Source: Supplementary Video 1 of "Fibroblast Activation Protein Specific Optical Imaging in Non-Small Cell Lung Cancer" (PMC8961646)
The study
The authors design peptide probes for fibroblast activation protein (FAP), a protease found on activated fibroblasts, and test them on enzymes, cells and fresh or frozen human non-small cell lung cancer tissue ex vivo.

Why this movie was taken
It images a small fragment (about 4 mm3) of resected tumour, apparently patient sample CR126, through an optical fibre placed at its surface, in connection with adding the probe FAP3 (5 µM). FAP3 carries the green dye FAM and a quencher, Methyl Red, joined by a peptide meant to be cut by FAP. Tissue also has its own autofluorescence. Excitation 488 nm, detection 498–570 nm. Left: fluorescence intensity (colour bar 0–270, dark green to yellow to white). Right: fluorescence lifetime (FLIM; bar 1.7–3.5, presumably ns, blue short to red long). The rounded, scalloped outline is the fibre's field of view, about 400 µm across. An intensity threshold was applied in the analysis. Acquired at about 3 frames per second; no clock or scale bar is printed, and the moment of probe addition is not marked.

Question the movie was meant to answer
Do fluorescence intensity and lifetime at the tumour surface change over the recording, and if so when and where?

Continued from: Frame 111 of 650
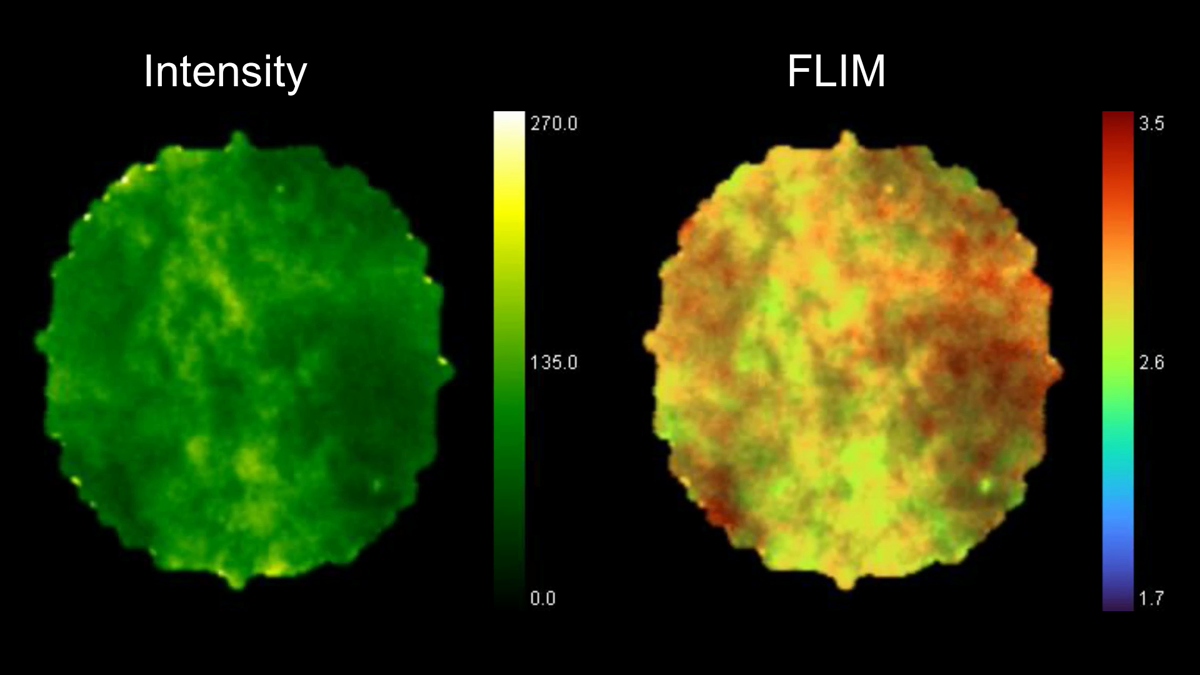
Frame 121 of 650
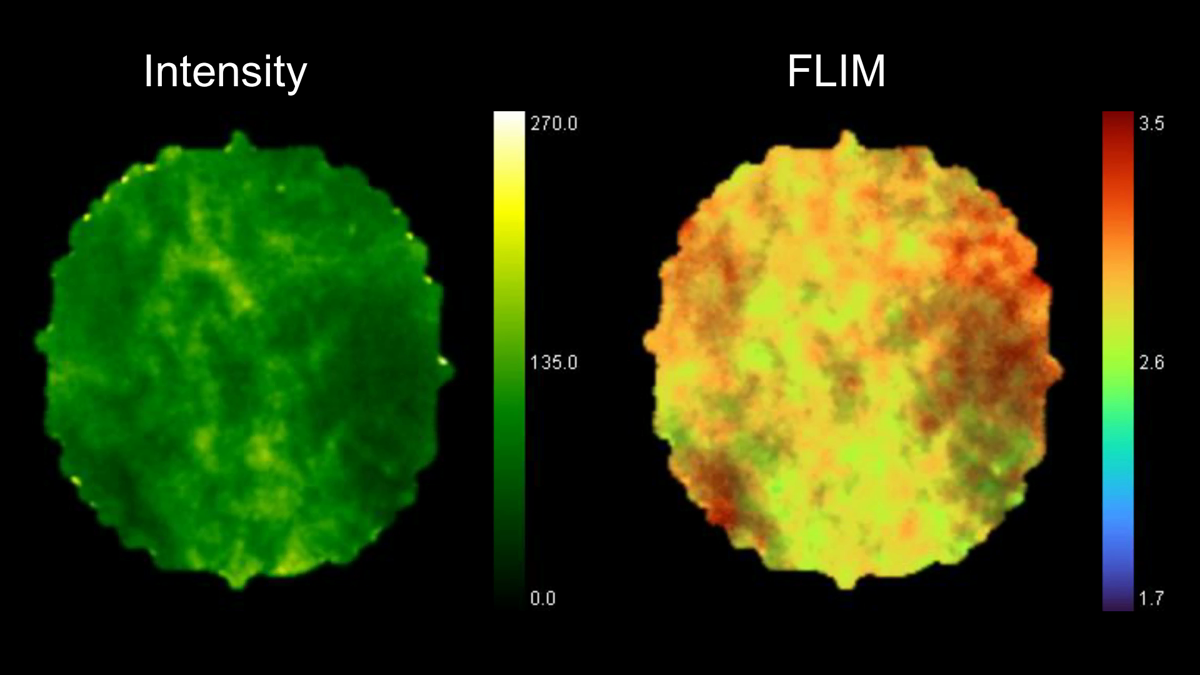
The tumour surface slides on as nearly one sheet, moving about 10–17 µm in this single image step (about 0.3 s), and its matrix shows no build-up of freed FAM. The whole field goes the same way, along the fibre and increasingly toward the dim flank, so the shearing seen before has largely given way to plain sliding. The apparent stillness before the shift only reflects one image being held on display.

Brightness follows the new position of the tissue. Strands entering the upper part of the dim flank raise emission there by about a fifth, while the lower flank on the other side loses about 7%. Lifetimes barely respond, changing by no more than about 0.05: the band stays near 2.8–2.9, the lower matrix near 2.8 and the dim flank near 3.0. The more vivid lifetime panel is mostly display scaling. Paired gains and losses around moving tissue fit a changed view, not an enzyme reaction.

The tiny bright point in the lower dim flank has faded and lies further along the direction in which the tissue moved. It therefore probably rides on the tissue.

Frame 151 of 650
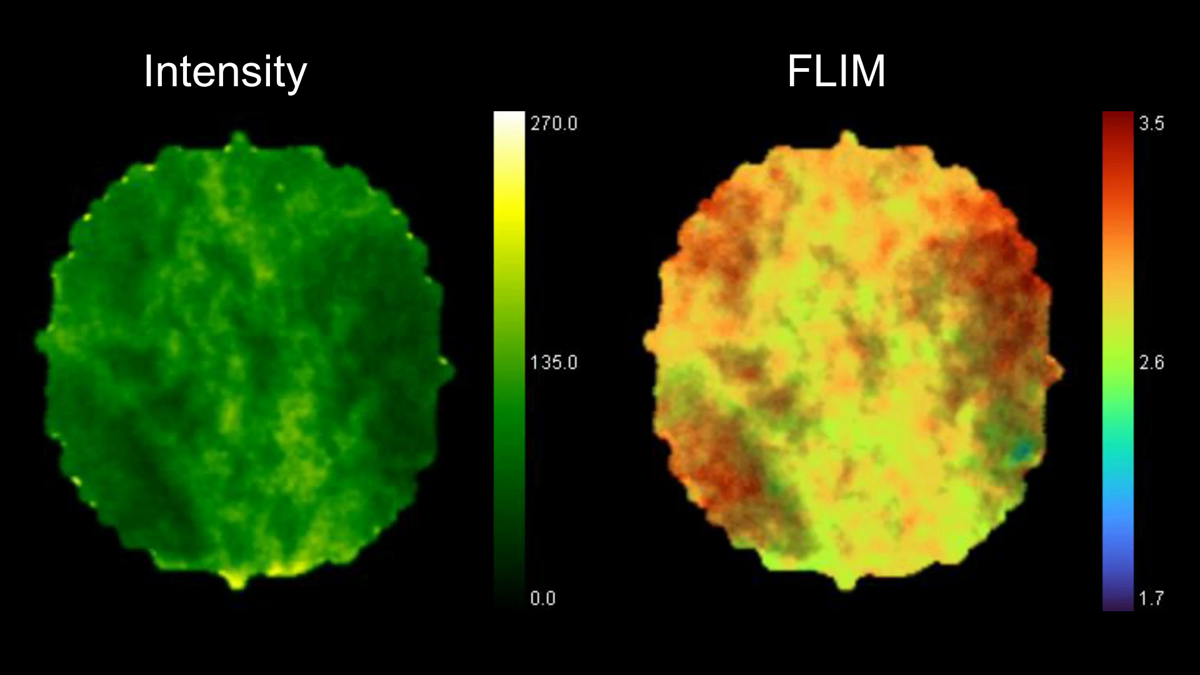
The tumour surface is still creeping obliquely across the fibre, and again shows no build-up of freed FAM. Over three image steps (about 1 s) the upper band and lower patches travel some 30–35 µm together, by roughly 17, 8 and 11 µm in turn, so the tissue slides as one sheet without a pause.

Small, dim, longer-lifetime islands within the band move with it, so they probably belong to the tissue; cell nests within stroma are one guess. The lower band stays near 2.8 and grows no brighter once its movement is followed; the upper band fades by about 6%. An oblique wedge of the lower flank dims by about 17% while its lifetime edges up from 2.82 to 2.86, reaching 3.1–3.3 in places. FAP cleavage should pair longer lifetime with brightening, so weaker contact or less fluorescent tissue, leaving more background, is likelier.

The short-lifetime spot in the opposite flank deepens to about 2.4 while travelling about 30 µm, as far as the tissue and in the same direction. It is therefore a small emitter in or on the tissue, not part of the fibre. A pigment-laden cell or particle is possible, but nothing identifies it.

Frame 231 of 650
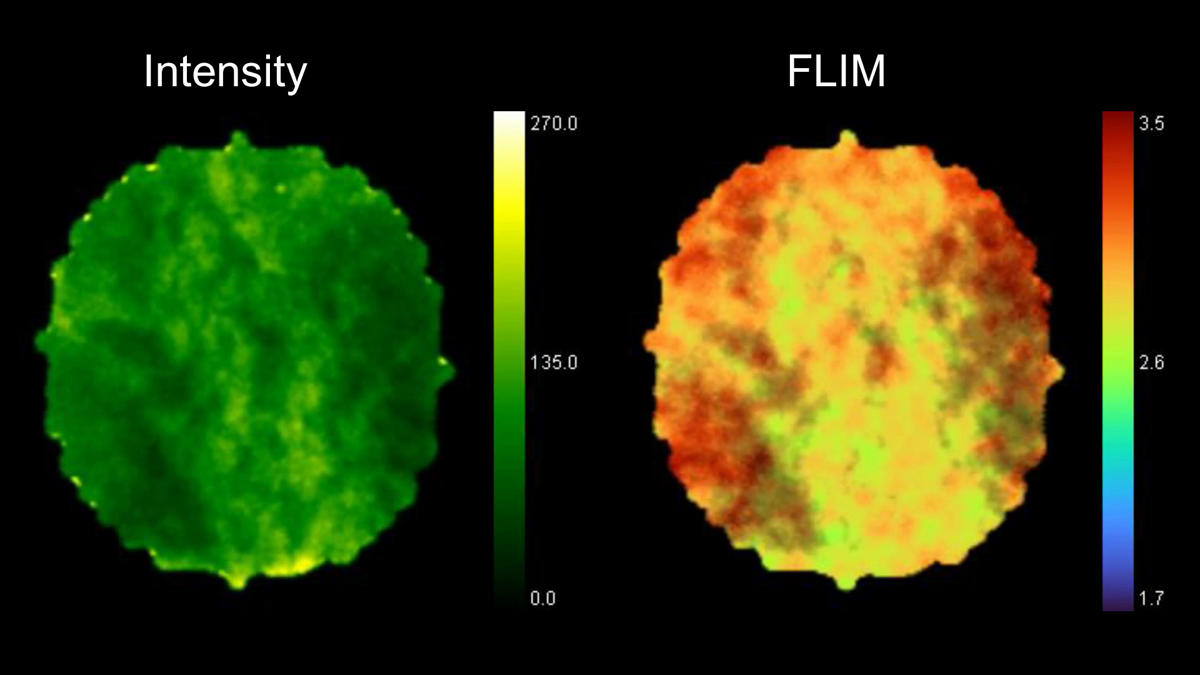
The tumour surface has largely come to rest, which allows slower changes to emerge. Over about 2.7 s the band and its dark central island creep only about 10 µm, nearly all of it in the first half.

Lifetime lengthens gradually where brightness also rises. The upper margin gains about 9% in emission and goes from about 2.89 to 2.95, and the neighbouring upper flank gains 8% with a similar shift. The upper band gains 4%. The lower-flank wedge lengthens most, from about 2.86 to 3.00, with a small gain. The opposite dim flank does not follow, staying near 3.0 and losing a little light in its upper part. Some of this could still be tissue settling under the fibre. Probe solution seeping in from one side, or early release of FAM, would also pair brightening with longer lifetime. Localised FAP cleavage remains unsupported, because the lower matrix stays near 2.8 without brightening.

The short-lifetime spot, which earlier travelled with the tissue, flashes as a bright point about 0.7–1 s into the interval and is then lost. A small particle moving in and out of a fibre core's view could flicker this way.

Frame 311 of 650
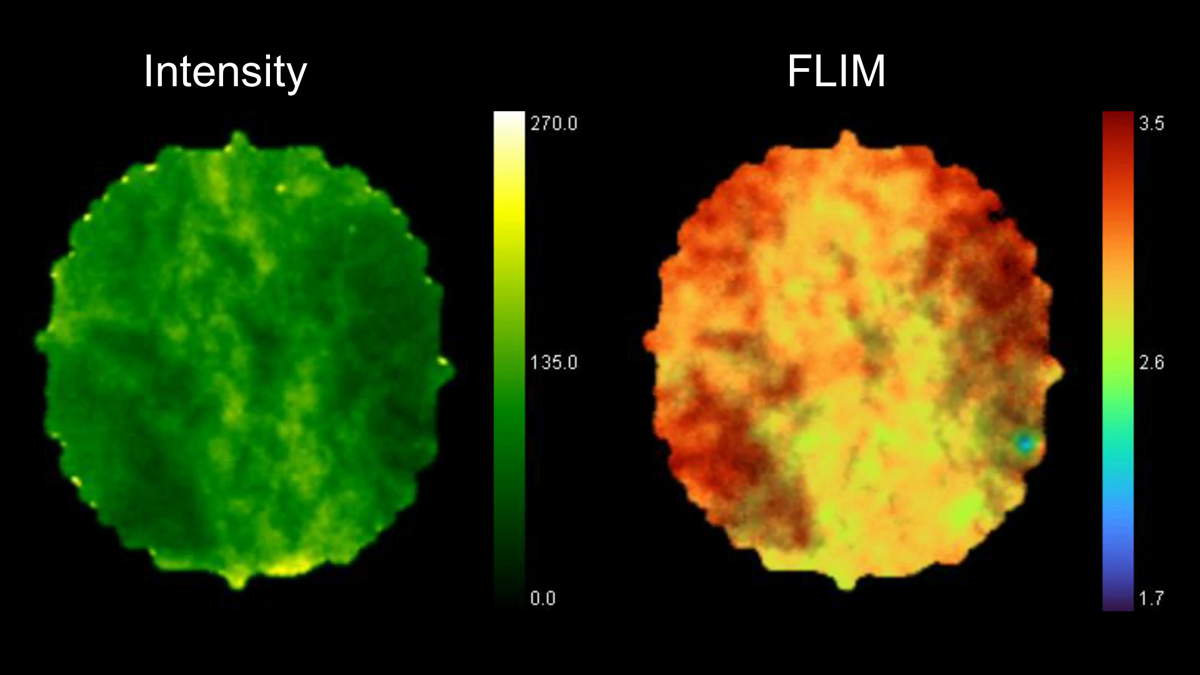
The tissue is now almost still, moving no more than a few micrometres in about 2.7 s, while slow lengthening of lifetime continues and brightness rises with it. The upper margin and upper flank gain about 6% in emission and go from 2.95 to 2.98 and from 3.01 to 3.08. The lower-flank wedge also gains about 6%, from 3.00 to 3.08. The upper band brightens by about 4% and lengthens slightly, to about 2.9. The lower matrix holds its brightness and stays near 2.8.

Brightening with longer lifetime is what added FAM should produce, whether cut from FAP3 or diffusing in. Bleaching of shorter-lived autofluorescence would dim the tissue, so it cannot be the main cause. The change is spread over margin, flanks and upper matrix rather than gathered on one structure, so it does not point to FAP-bearing fibroblasts.

The upper part of the dim flank lengthens from about 3.0 to 3.2, and tiny gaps open at its margin. About a quarter of the tissue that keeps a lifetime value is dimmer, so values beyond the displayed range are likelier than weak signal. The central island turns somewhat shorter, so its earlier lengthening did not last. The short-lifetime spot returns and deepens to about 2.2–2.3, as a dim point in still tissue.

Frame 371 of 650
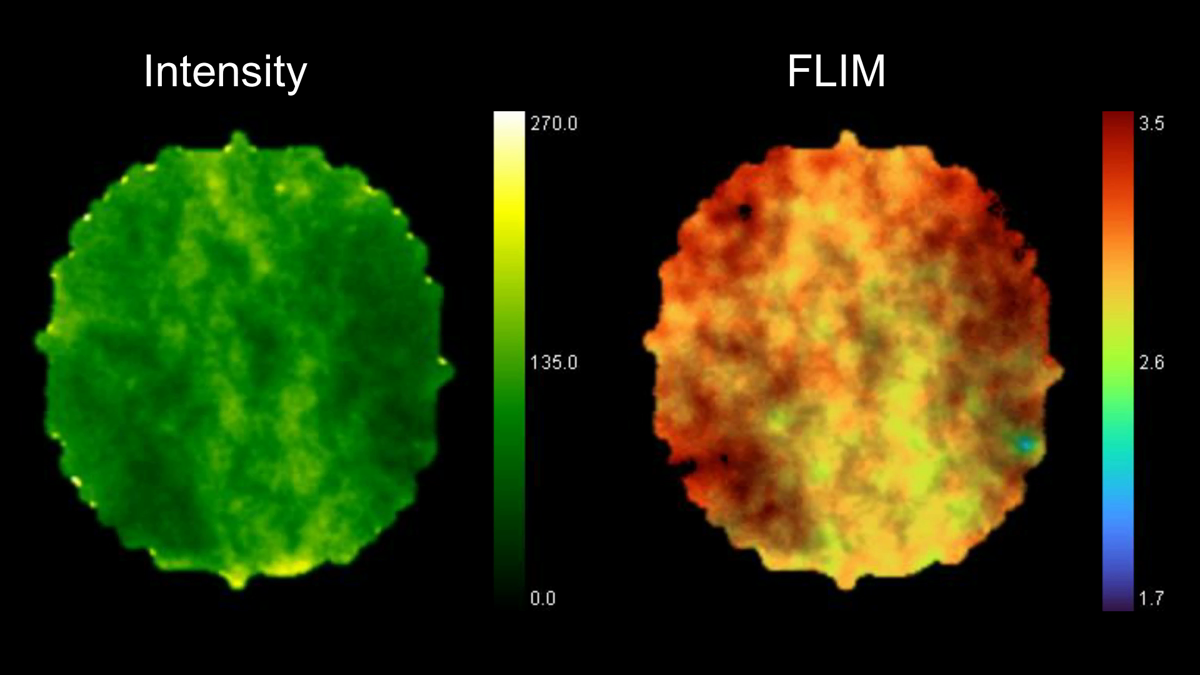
The tumour surface is almost still, and both lifetime and brightness continue a slow upward drift. Over about 2 s the upper margin and upper band gain 3–4% in emission and lengthen by about 0.06, to about 3.0 and 2.95. Both upper flanks gain about 5% and reach roughly 3.1–3.25. The lower matrix alone stands nearly still, at unchanged brightness and about 2.8.

With the tissue in place, sliding is a poor explanation, and bleaching would have lowered emission somewhere. A small, growing amount of FAM mixed with autofluorescence fits best, whether from FAP cleavage or from dye diffusing in. The presumed matrix takes part above but not below, so the pattern follows position on the surface more than tissue type. That favours dye spreading from one side over enzyme acting at the stroma, though it does not exclude the latter.

The small gaps in the dim flank come and go, and new ones open in the lower flank and, late on, in the upper flank. They lie where lifetime is longest but not where emission is weakest, so lifetimes beyond the displayed range or failed fits are likely. The short-lifetime spot stays put with the still tissue.

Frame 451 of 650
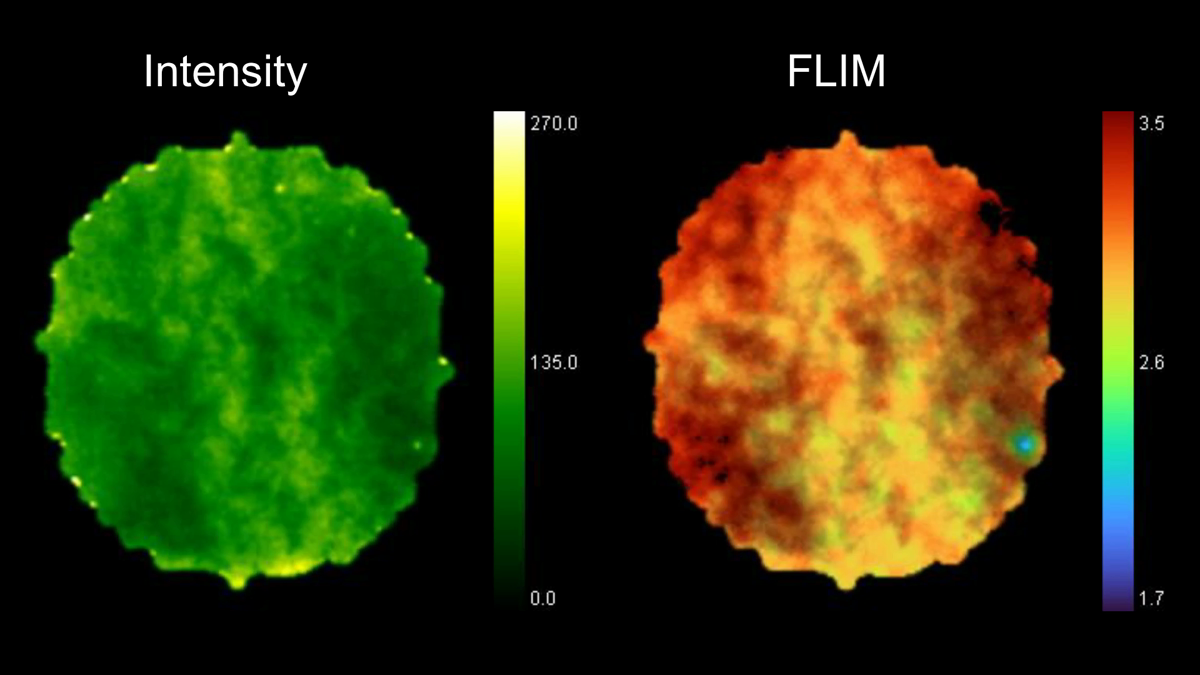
The tumour surface stays in place while its lifetime keeps creeping upward, now with brightening mainly in the dim tissue. Over about 2.7 s the upper margin and upper band keep nearly the same brightness but lengthen to about 3.1 and 3.0. The lower matrix stays as bright and goes from about 2.83 to 2.86. The flanks gain 3–6%, most in the lower wedge.

Lengthening at steady brightness is where bleaching of shorter-lived autofluorescence could contribute, but no part of the tissue clearly dims, so bleaching alone is not supported. FAM added in small amounts would show most readily in dim tissue and be diluted in bright matrix, which matches the flanks. Nothing here separates local cutting by FAP from dye spreading in.

The drift is uneven: the dim central island lengthens to about 3.1, while the short-lifetime spot deepens to about 2.1 and regains its bright point over the last second. That spot earlier travelled with the tissue, so it is probably a small emitter within it. Two other sharp points over the upper tissue have never moved, even while tissue slid beneath them, and these do look like individual fibre cores.

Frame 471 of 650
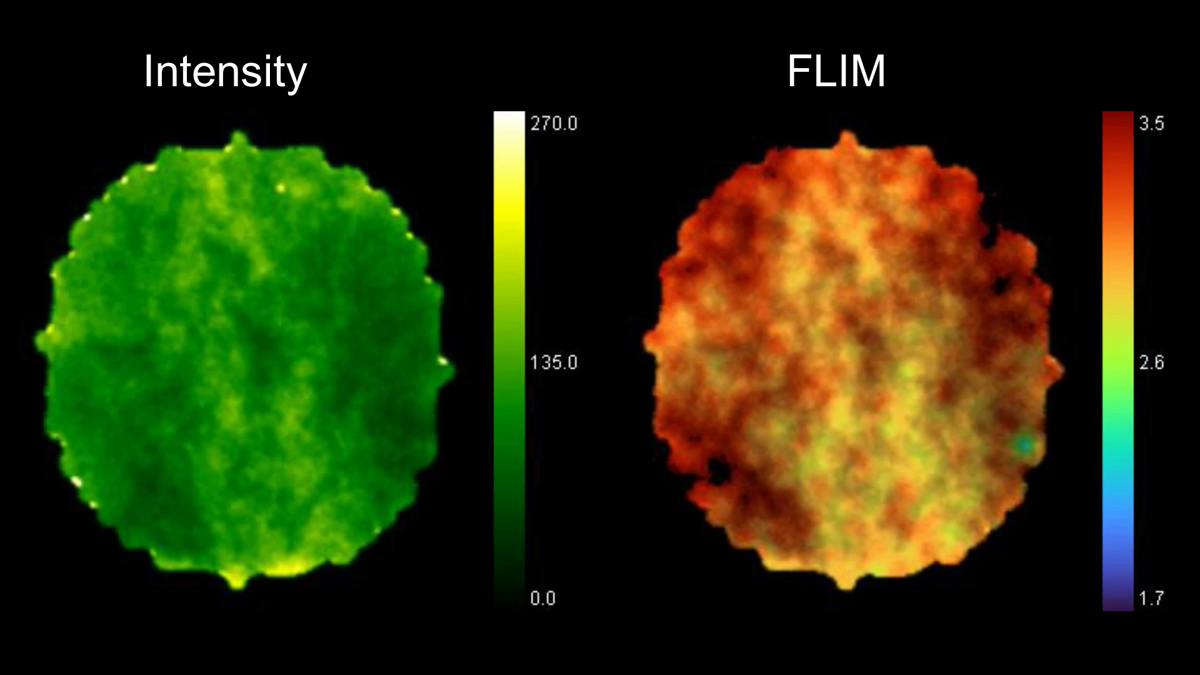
The upper tissue and its flanks brighten together over only two image steps (about 0.7 s), while the surface on one flank shifts slightly. The upper margin and the upper part of the dim flank gain about 4%, and the upper band and the rest of that flank about 3%. The lower matrix gains barely 1% and stays near 2.85. Lifetime moves little, by up to about 0.05, to about 3.1 in the upper margin and 3.2–3.3 in the upper flanks.

The centre moves only 1–3 µm, but the flank opposite the dim one slides by about 8–11 µm. A small change of contact may therefore have let more liquid in, or changed how much tissue light is collected. A gain in light argues against bleaching as the cause. Dye entering along the edges fits, and FAP cleavage there remains possible but unlocated. The duller lifetime panel is display scaling.

Gaps in the lower flank enlarge and those in the dim flank nearly double. Both lie where lifetimes were already about 3.4, again suggesting values out of range or failed fits. The short-lifetime spot weakens to about 2.4 and loses its bright point, as a small, flickering emitter in the tissue could.

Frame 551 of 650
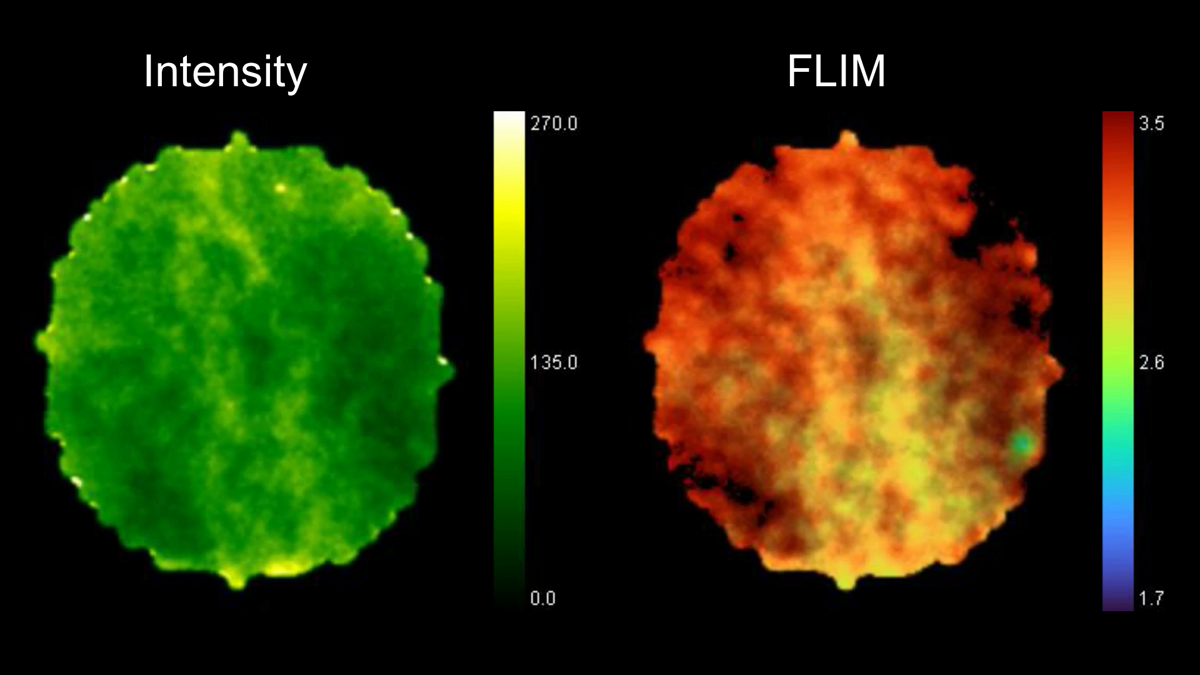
Long lifetimes and extra light now spread together through the upper tissue and both flanks. Over about 2.7 s the upper part of the dim flank brightens by about 13%, the rest of that flank and the lower wedge by 7%, and the upper margin and opposite upper flank by about 5%. Lifetimes lengthen by up to about 0.1, reaching 3.2–3.3 in the upper margin and upper flanks. The upper matrix goes from about 3.0 to 3.1 with a gain of only 2%, and its strand stands out more sharply. The lower matrix neither brightens nor lengthens much, staying near 2.9.

Bleaching cannot add light, so a source of long-lived emission is needed, and FAM is the obvious candidate. A change led from the edges and weakest in the lower matrix fits probe or free FAM diffusing in. One flank also slides another 8–9 µm, so new openings at the margin may help liquid enter. Local cleavage is still possible, but nothing ties the change to fibroblasts.

The gap in the upper dim flank grows overall, though it shrinks and re-opens on the way. Tissue there emits more than dim areas that keep a value, so lifetimes beyond the displayed range are likely. The short-lifetime spot fades, then returns to about 2.4.

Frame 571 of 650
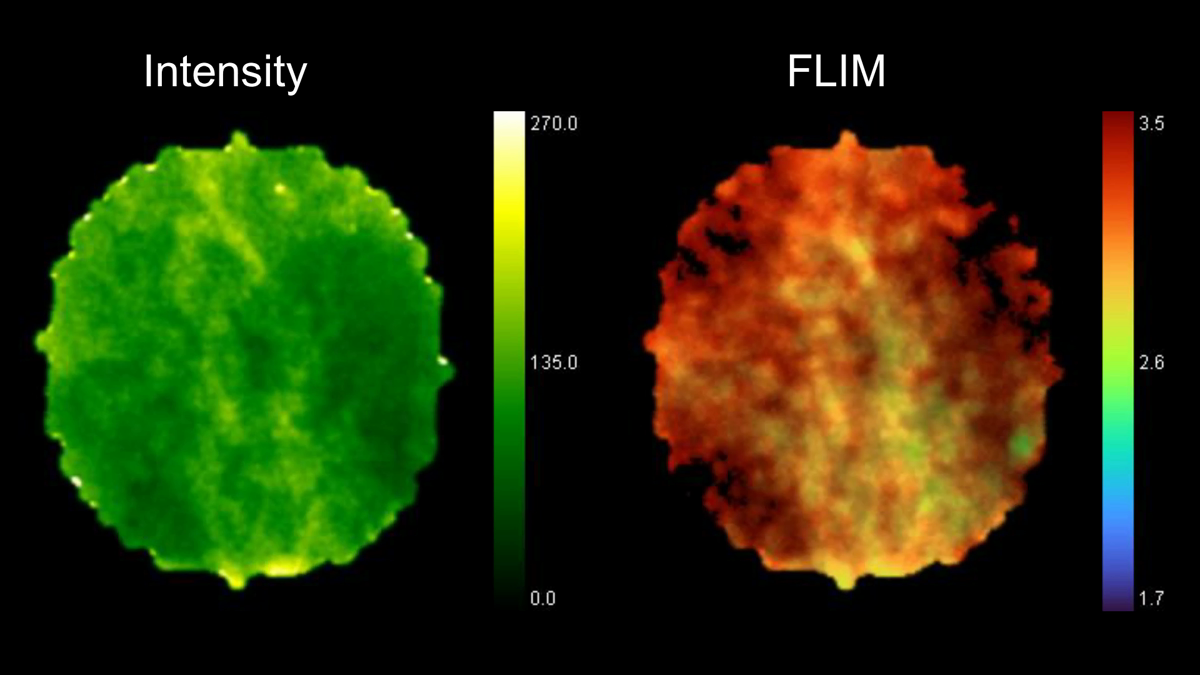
The upper tissue and flanks again gain light, which is what added free FAM would produce. In two image steps (about 0.7 s) the upper part of the dim flank brightens by about 5%, the flanks below by 3–5%, and the upper margin by under 2%, while the lower matrix does not change. Lifetime rises only slightly in so short a time, to about 3.3 in the upper flanks. New gaps open in the upper flank that had only small holes, although it emits more than much of the dim tissue, again suggesting values beyond the displayed range. Dye entering from the edges fits best; FAP cutting probe there is possible, but nothing locates the enzyme.

The upper strand sharpens and brightens slightly yet stays near 3.0–3.1, and the strip beside the central island stays near 2.85. Autofluorescent collagen or elastin pressed closer to the fibre is likelier than freed FAM in the strand.

The flank opposite the dim one shifts by about 5 µm as the light rises, so part of the gain may come from changed contact or from liquid let in at that edge.

